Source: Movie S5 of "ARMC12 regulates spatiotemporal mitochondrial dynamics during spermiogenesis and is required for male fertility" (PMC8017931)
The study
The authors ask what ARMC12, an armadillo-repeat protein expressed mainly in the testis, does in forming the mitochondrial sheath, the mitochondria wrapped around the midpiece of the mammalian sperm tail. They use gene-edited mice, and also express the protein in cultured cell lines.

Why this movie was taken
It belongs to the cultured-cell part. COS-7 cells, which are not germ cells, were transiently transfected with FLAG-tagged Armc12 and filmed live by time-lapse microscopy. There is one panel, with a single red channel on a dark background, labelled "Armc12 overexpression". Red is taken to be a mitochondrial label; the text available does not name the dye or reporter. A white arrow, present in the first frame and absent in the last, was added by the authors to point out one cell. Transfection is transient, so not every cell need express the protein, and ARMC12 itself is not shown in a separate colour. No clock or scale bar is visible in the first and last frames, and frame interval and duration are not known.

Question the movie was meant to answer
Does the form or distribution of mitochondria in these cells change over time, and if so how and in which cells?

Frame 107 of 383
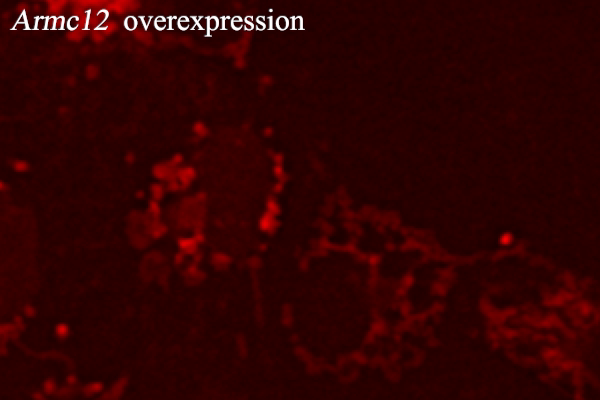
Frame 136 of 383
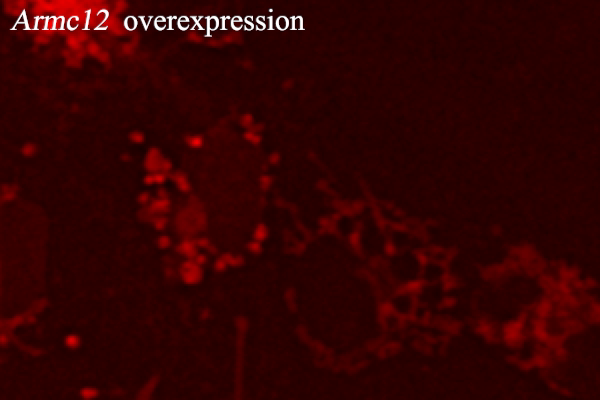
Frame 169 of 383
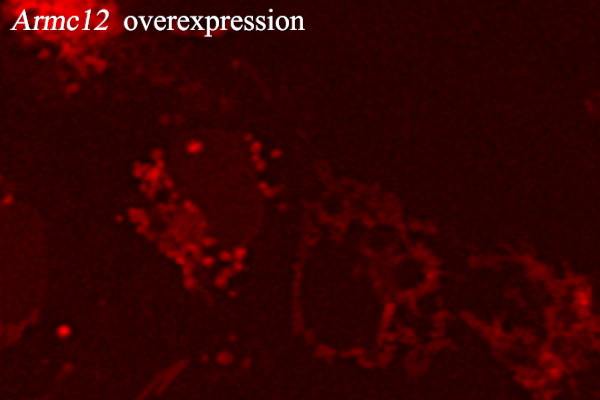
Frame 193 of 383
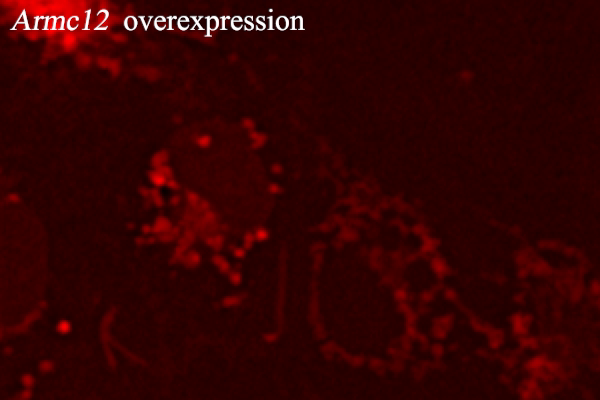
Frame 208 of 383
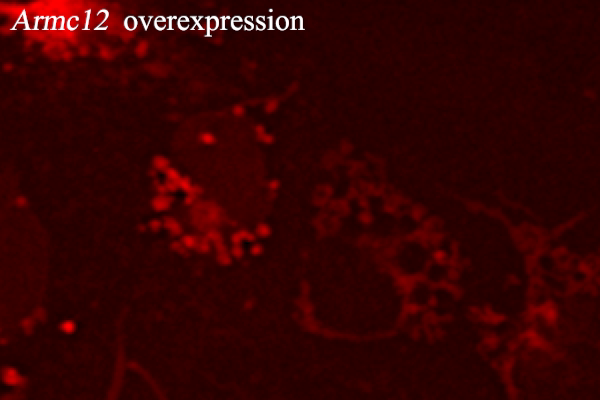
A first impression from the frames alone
The nucleus may move and reshape around a nearly stationary dim body, turning a side cluster into a polar one. Seen: by eye, the dim body stays at almost the same place in the field from about frame 73 to the end. The hazy nuclear outline shifts from beside it to above it and changes from tall (73-142) to broad, with a flattened lower edge against the cluster (328-383). Established: nuclei can be moved and rotated around a centrosome by dynein and the LINC complex. Inference: part of the apparent gathering of mitochondria at one nuclear pole could come from nuclear migration around a fixed centrosome/Golgi-like hub rather than from mitochondria being pulled together. The notes measure tightening but do not separate these two motions. If true, this changes how the main result is read.

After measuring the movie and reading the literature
Nucleus swings around hub as mitochondria gather
In the one marked cell the nucleus swings about 90 degrees around a nearly fixed dim spot, which explains much of why the mitochondria end up on one side of it; the mitochondria also draw together on their own, and one neighbouring cell without clumped mitochondria shows a similar swing.

What could not be tested comes first. There is one arrowed cell, no mock movie, no nuclear, centrosome or Golgi marker and no expression marker. Rigid nuclear rotation was tested by interior texture and not confirmed. Cause is therefore untested.

The movie was made to show mitochondria aggregating in a COS-7 cell after Armc12 transfection. The first reader asked whether part of that picture comes from the nucleus moving round a fixed point. In this cell, it does, in part.

There are 80 real time points, 3 min apart by the SI. Dye haze outlines the nucleus well enough to segment, and a round dim juxtanuclear body is plain. From about frame 110 to 340 the nucleus orbits the body by about 90 degrees counter-clockwise. Relative to a bright dot elsewhere in the field it moves about 80 px, the bead centroid about 21 px and the dim body about 7 px, so stage drift is not the main cause. The long axis turns with the orbit at near-constant area, but aspect ratio dips midway and beads hide the lower edge; turning and reshaping cannot be separated.

Nuclear displacement is thus the larger contributor to where the cluster lies relative to the nucleus. Yet the beads also gather by measures that ignore the nucleus: spread about their own centroid falls from 57 to 48 px and distance to the dim body from 54 to 44 px, at 4 of 4 thresholds. Some measurements go the other way. The outermost beads barely come closer (88 to 81 px), bead-to-nucleus distance does not fall, bead brightness rises, and beads leave the far side mostly before most of the swing. I give no percentage split because the two motions are not additive.

One neighbour (1 of 1 examined) keeps network-like mitochondria, yet its nucleus also swings roughly 95-110 degrees round its hazy zone. That track is rougher, 37 degrees by frame 289 when followed automatically, and its hub itself moves, so it supports 'nuclei swing here without clustering' but not 'the hub is fixed'.

The paper text, Fig. 4 and SI Figs S6-S7 do not describe nuclear motion. The nearest paper opened tracks nucleus against centrosome in glioma cells; nuclear rotation and tethered perinuclear mitochondria are also known. What is left is a caution from one cell: aggregation stands, but a cluster at one nuclear pole does not by itself show mitochondria were pulled there.

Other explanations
A. Stage or whole-field drift: about 5%. Subtracting the reference dot makes the dim body more stationary (about 7 px) and leaves the nuclear shift (about 80 px). The dot is debris or part of another cell, so imperfect.

B. Reshaping rather than turning of the nucleus: about 35%, unresolved. For turning: axis follows orbit, area near constant. Against: aspect dips to 1.33; lower edge hidden by beads; texture matches only at lag 1, with lags 4, 8 and 16 at the mirrored-null level.

C. Beads push or mould the nucleus: about 15%. The flat edge faces the cluster, but the neighbour swings without a bead cluster.

D. Whole-cell rotation or migration: about 15%; no cell outline. The dim body hardly moves, and a bead lying over the nucleus stays near x 184-204, y 135-145 until late, so not everything turns with the nucleus. The neighbour's hub does move, which favours migration there.

E. Beads pulled together with nuclear motion irrelevant: not supported for polarity, retained for tightening. For it: far-side bead loss occurs mostly before most of the swing, so bead movement also contributes to polarity.

F. Brightness or focus change mimics gathering: about 10%; the result holds at 4 thresholds, but bead area and intensity rise.

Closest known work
Nearest opened: PMC3972233 (opened in passages): tracks nucleus and centrosome in glioma cells; strongly correlated but flexible coupling; dynein needed in C6. Same: nucleus moves relative to a centrosome-like point. Differs: other cells, real centrosome marker, no mitochondrial clusters.

PMC12387757 (opened in passages): actomyosin-driven clockwise nuclear rotation with cytoplasmic circulation in Caco-2. Differs: cell type; here the sense is counter-clockwise on screen.
PMC2778554 (opened in passages): DMPK A overexpression causes mitochondrial fragmentation and perinuclear clustering, 3-min time-lapse. The passages read do not separate nuclear motion.
PMC9568670 (opened in passages): mitofusin variant tethers mitochondria into perinuclear clusters.
PMC12302250 (opened in passages): bafilomycin-induced mitochondrial retrograde shift correlates with nuclear deformation.
PMC8017931 (opened, source): aggregation in the same movie.
PMC2819424 (Levy & Holzbaur 2008, dynein-driven nuclear rotation in fibroblasts): tried, not available; known here only by title.

What is left as new: only the separation of nuclear swing from bead gathering in this one ARMC12 cell, as a caution on reading the movie.

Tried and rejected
Ellipse fit to the nucleus returned nothing; replaced by segmentation.
Regional phase-correlation drift sums disagreed between regions, so not used for correction.
Texture rotation: the first version looked positive at lag 1 but was open to bead-edge leakage; the stricter version with mirrored null did not follow texture past lag 1. Rigid rotation is not proven.
Swapping early and late beads and nuclei: early beads with late nucleus R 0.85, late beads with early nucleus 0.83, real late 0.70. The motions are not additive, so no percentage split is claimed.
My earlier wording that the bead centroid 'barely moves' holds only net and in field coordinates; relative to the reference dot it moves about 21 px.
Dim-body track after frame 350 and neighbour-hub automatic track after frame 332 rejected.

